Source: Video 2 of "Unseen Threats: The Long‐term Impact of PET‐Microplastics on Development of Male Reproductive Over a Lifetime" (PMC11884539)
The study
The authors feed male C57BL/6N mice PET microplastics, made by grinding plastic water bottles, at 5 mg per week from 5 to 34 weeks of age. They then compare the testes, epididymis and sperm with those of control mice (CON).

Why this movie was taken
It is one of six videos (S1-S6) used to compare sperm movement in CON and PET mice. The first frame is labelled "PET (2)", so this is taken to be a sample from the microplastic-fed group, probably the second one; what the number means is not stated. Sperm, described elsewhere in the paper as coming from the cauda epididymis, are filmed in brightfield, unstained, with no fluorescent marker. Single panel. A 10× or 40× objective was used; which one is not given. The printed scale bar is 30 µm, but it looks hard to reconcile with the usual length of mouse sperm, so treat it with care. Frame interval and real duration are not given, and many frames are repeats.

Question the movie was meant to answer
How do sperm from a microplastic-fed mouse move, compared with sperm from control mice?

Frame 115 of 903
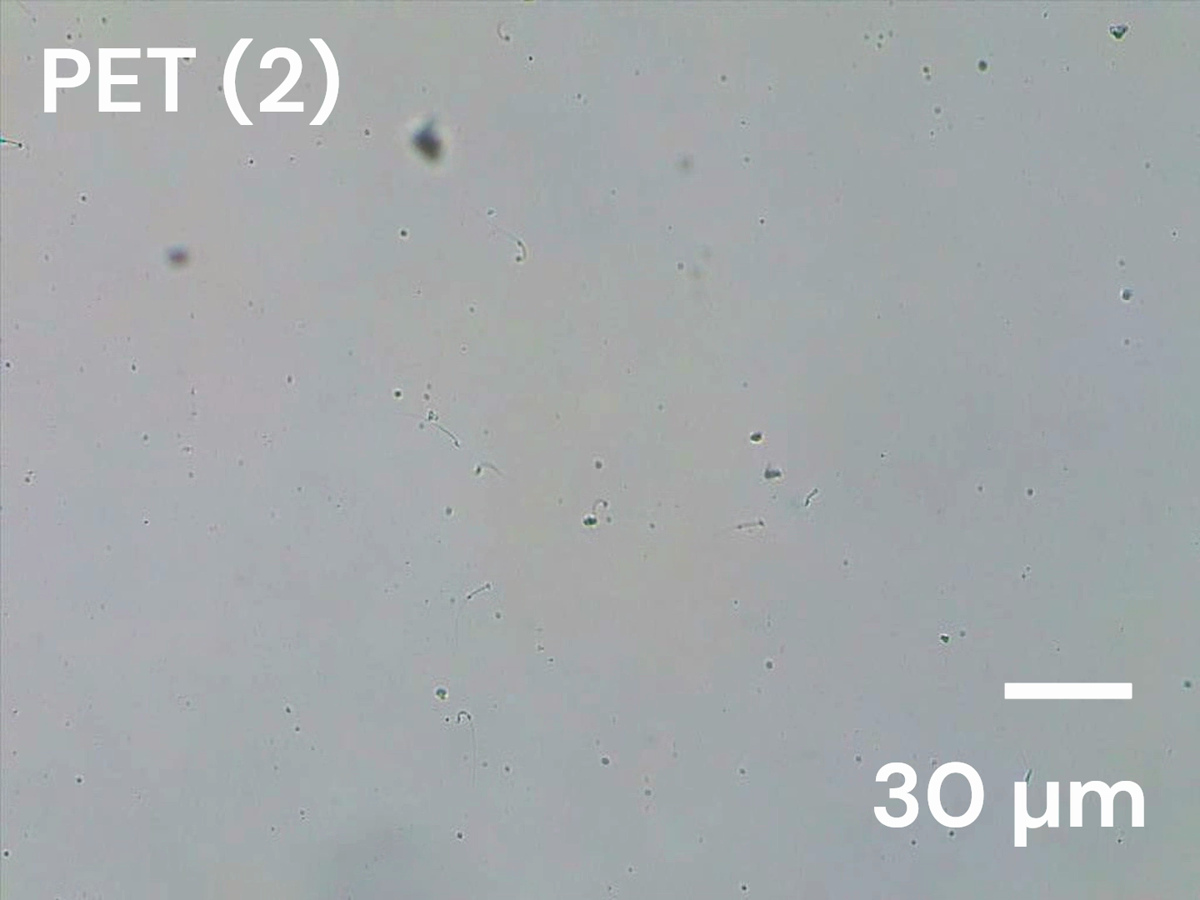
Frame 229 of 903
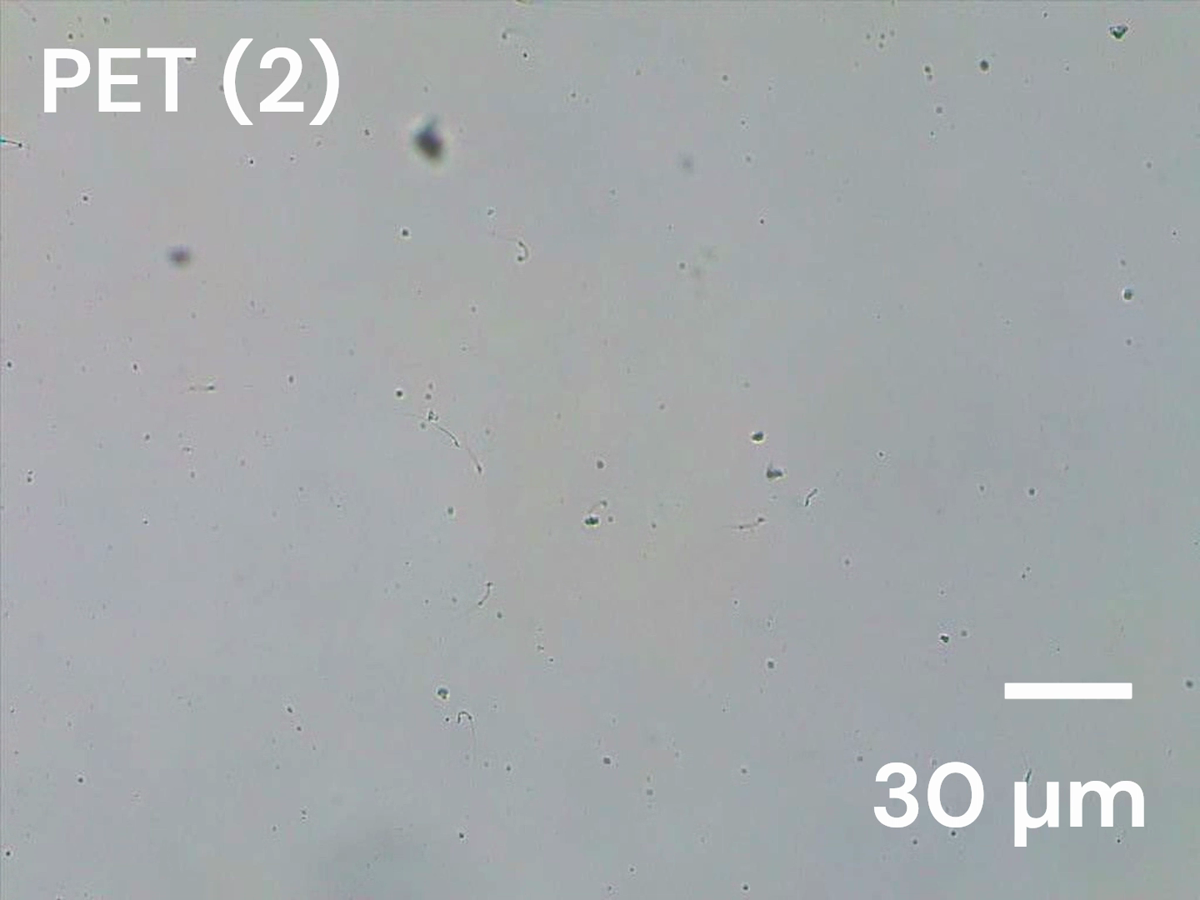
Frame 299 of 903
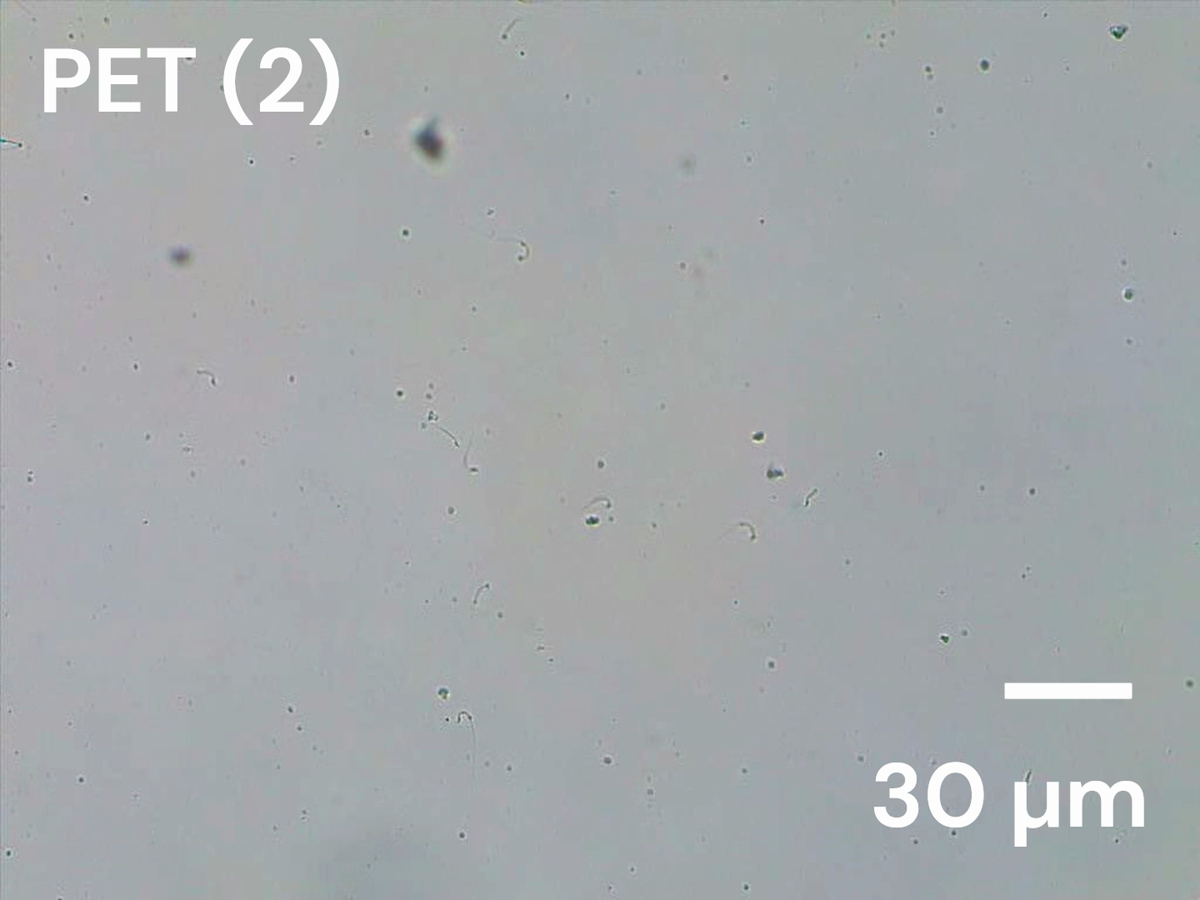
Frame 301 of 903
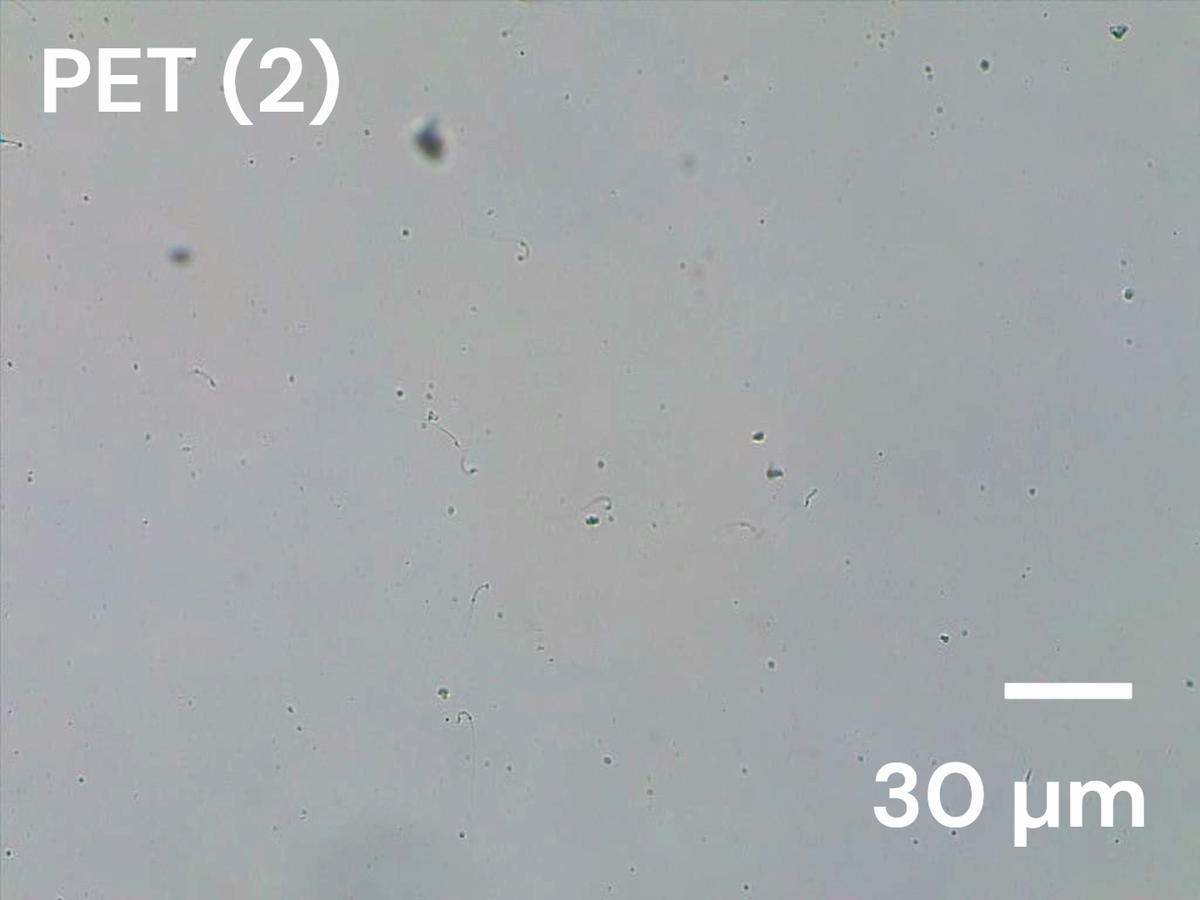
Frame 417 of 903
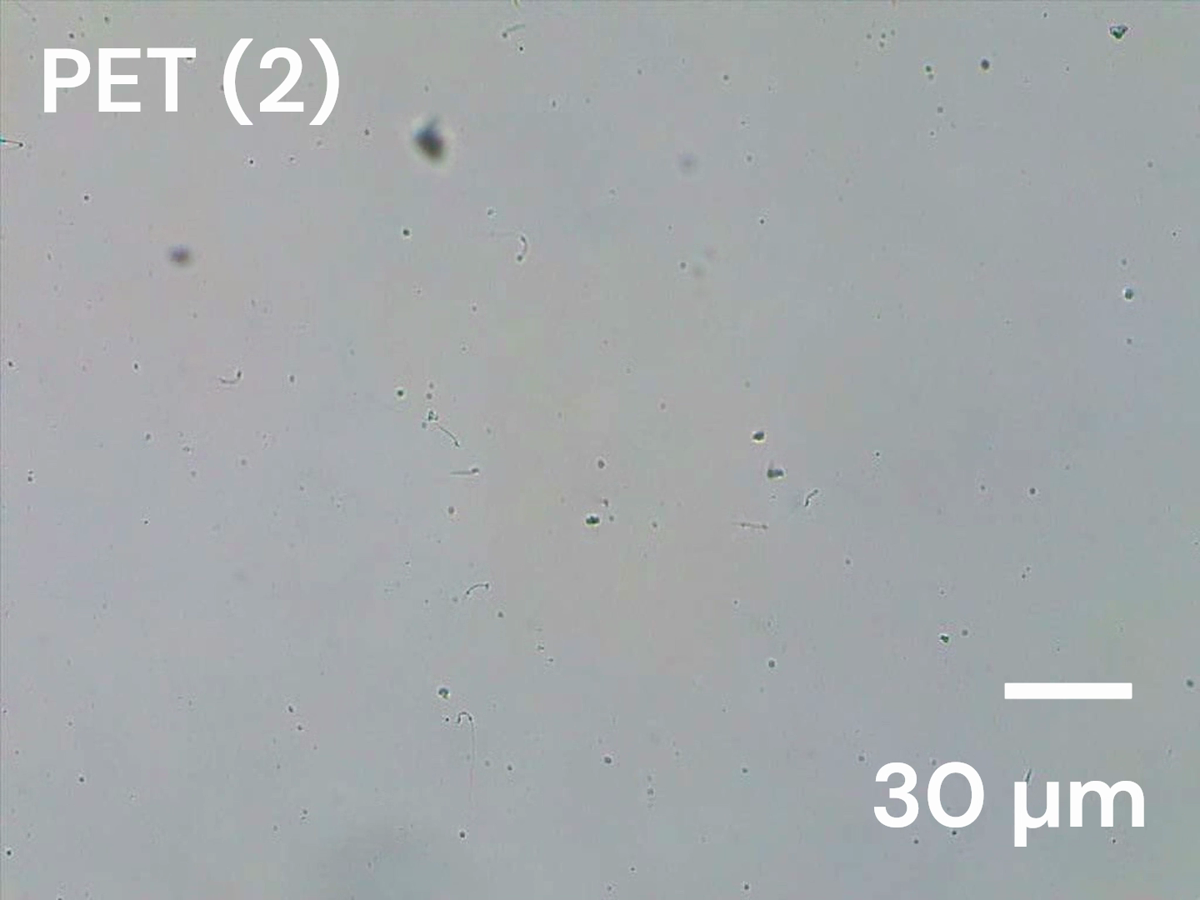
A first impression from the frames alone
One sperm runs a repeatable, very slow relaxation-type cycle: fast folding, long hold with creeping tail, then opening. Seen: the sperm goes from straight to hooked early (between frames 26 and about 57). It holds the hook while its faint tail settles from slanted (104-207) to level (258-413). It opens to nearly upright (516-542), refolds by about 575, and the tail repeats the slanted (615-671) to level (774-903) sequence. The second cycle retraces the first in order, so this is not a random twitch or a dead cell drifting. It takes about 500 frames against 20-50 for active neighbours. Inference: a slow state variable (ATP, calcium, or strain in a tail stuck to the glass) may build until the axoneme switches sides, as in a relaxation oscillator. Only one full cycle and part of a second are seen. The tail also passes close to a stationary particle, so a snag-and-release cycle is a serious alternative.

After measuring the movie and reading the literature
A stuck sperm folds, holds and refolds slowly
One stuck mouse sperm folded its tail quickly, held the fold for hundreds of frames, opened and folded again, ten times slower than a beating neighbour; this looks like a tail beat that stalls, but with two folds in one cell neither a steady rhythm nor a cause is shown.

Two limits come first. The sequence is one cell with two folds and one complete opening, so a period cannot be tested. No ATP, calcium, force or time calibration exists, so the cause is untested.

What is seen is clear. A mouse sperm, loosely held near its head, folds its midpiece: the chord falls from about 22 to 15.5 pixels by frame 73, creeps to 14, lengthens slowly from about frame 340, and the tail swings open at frames 485-535. It then refolds, crossing 18 pixels at frame 559, at nearly the same peak rate (0.297 against 0.285 pixels per frame). The folds are 502 frames apart, while one neighbour beats every 50 (16 peaks). Drift, keyframes and debris do not explain it.

The first reader called this a repeatable relaxation cycle. The slow creep and fast fold are real, but the retracing is only approximate: the second hold is longer and tighter, chord curves correlate 0.69, and 3 of 12 tail matches are out of order. A stable slow oscillator is not shown.

The order of bending points to an active beat. In the one opening, the midpiece straightens before the tail; in both folds, bending starts in the midpiece. A slight reverse bend precedes the second fold. Against a simple pause between normal strokes, the midpiece took about 140 frames to open. Snagging is less likely but open: the tail passes a faint particle smoothly three times and is clear before the fast swing, yet that particle seems to shift about 0.6 pixel towards the tail and back in the first cycle, not in the second. Sticking to the glass was not tested.

Other recordings give limited support. No long cycle appears in 26 windows from three distinct recordings. Two cells, both in PET (1), hold a hook and release, with bouts of 8-80 and 8-44 frames. A series from beating to arrest is my inference from different cells.

The paper says only that movement decreased, and Figure 4 shows still images and counts. The nearest paper opened shows extracted bull sperm bending at 0.18 Hz; mouse midpieces fold and sometimes reopen after egg fusion. What is left is one example in an intact, stuck mouse sperm.

CON (1), (2) and (3) are one recording with three labels, so nothing here bears on plastic. A long recording of stuck sperm at known frame rate, with dwell and stroke times measured separately, would decide between stalling and rhythm.

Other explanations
1) Sticking or snag and release, on the faint particle or the glass (0.2). For: the tail lies on or near a faint particle at crop (72,73). That particle's centroid, relative to the bright particle, moves about 0.6 px towards the tail between f341-401 and f421-481 and back about 0.4 px by f491-531, as a small pull would give. Against: in the second cycle it does not follow the tail (offset -0.43 px with the tail above, -0.49 px with it below), and the tail itself enters the measuring window. The tail passes the particle's level smoothly 3 times (about f165, f410-420, f695); it is about 6 px clear before the fast swing; the midpiece starts opening near f340. Bright and far particles keep their separation within about 0.6 px. Adhesion to glass cannot be excluded. 2) Slow calcium oscillation (0.05, within the oscillator share): human sperm show about 1 spike per minute, with behaviour switches; no calcium data here. 3) Passive drift, stage or flow (under 0.02): debris does not jump at the events. 4) Loop, splice or compression artefact (under 0.02): neighbour A keeps beating through the holds. 5) Plastic effect: cannot tell, one control recording.

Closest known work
Nearest opened: PMC4749303: extracted bull sperm models with ATP show oscillatory sliding and bending at 1.2 and 0.18 Hz. Same: very slow cyclic flagellar bending. Differs: membrane removed, microtubules extruded. PMC11560130 (opened): after egg fusion the mouse midpiece folded in 61.8% and 31.6% of those unfolded. Same: reversible midpiece fold. Differs: fusion, minutes; no refolding in the passages read. Left as new: only that one intact, stuck mouse sperm folds, opens and refolds over about 500 frames. PMC8812456 (opened): human calcium spikes about 1 per minute; no midpiece folding. PMC9941515 (opened): Odf4-null fixed hairpins with no midpiece beat; control mice also have some bent tails. PMC8159377 (opened): tethered mouse sperm, cycle 0.16 s. PMC4354980 (opened): tethered mouse sperm; no such hold in passages read. PMC10063217 (opened): hysteretic curvature-switch beat model. PMC10061002 and PMC6249098: search openings only. All opened papers were read in passages, except PMC8812456 (read whole).

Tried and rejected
Loop or splice, stage motion and keyframe artefact rejected. Exact retracing of cycle 1 by cycle 2 rejected: correlation 0.69, 3 of 12 tail matches out of order. Midpiece image matching dropped as evidence for order, because mismatched phases score nearly as high. Lag scan in a check was badly windowed and is not used. The single reference particle in a check drifted against the others, so bright-to-far separation is used. A check labels 92% of target frames as held, but the threshold also counts the slow opening (f340-481), so this is slow plus held time; per-cell thresholds and window sizes make speeds between cells not comparable, and short plateaus are missed. A first attempt at a check failed for lack of memory. Fixed hook in PET (1) at (695,600) shows two steps in its trace that were not followed up.

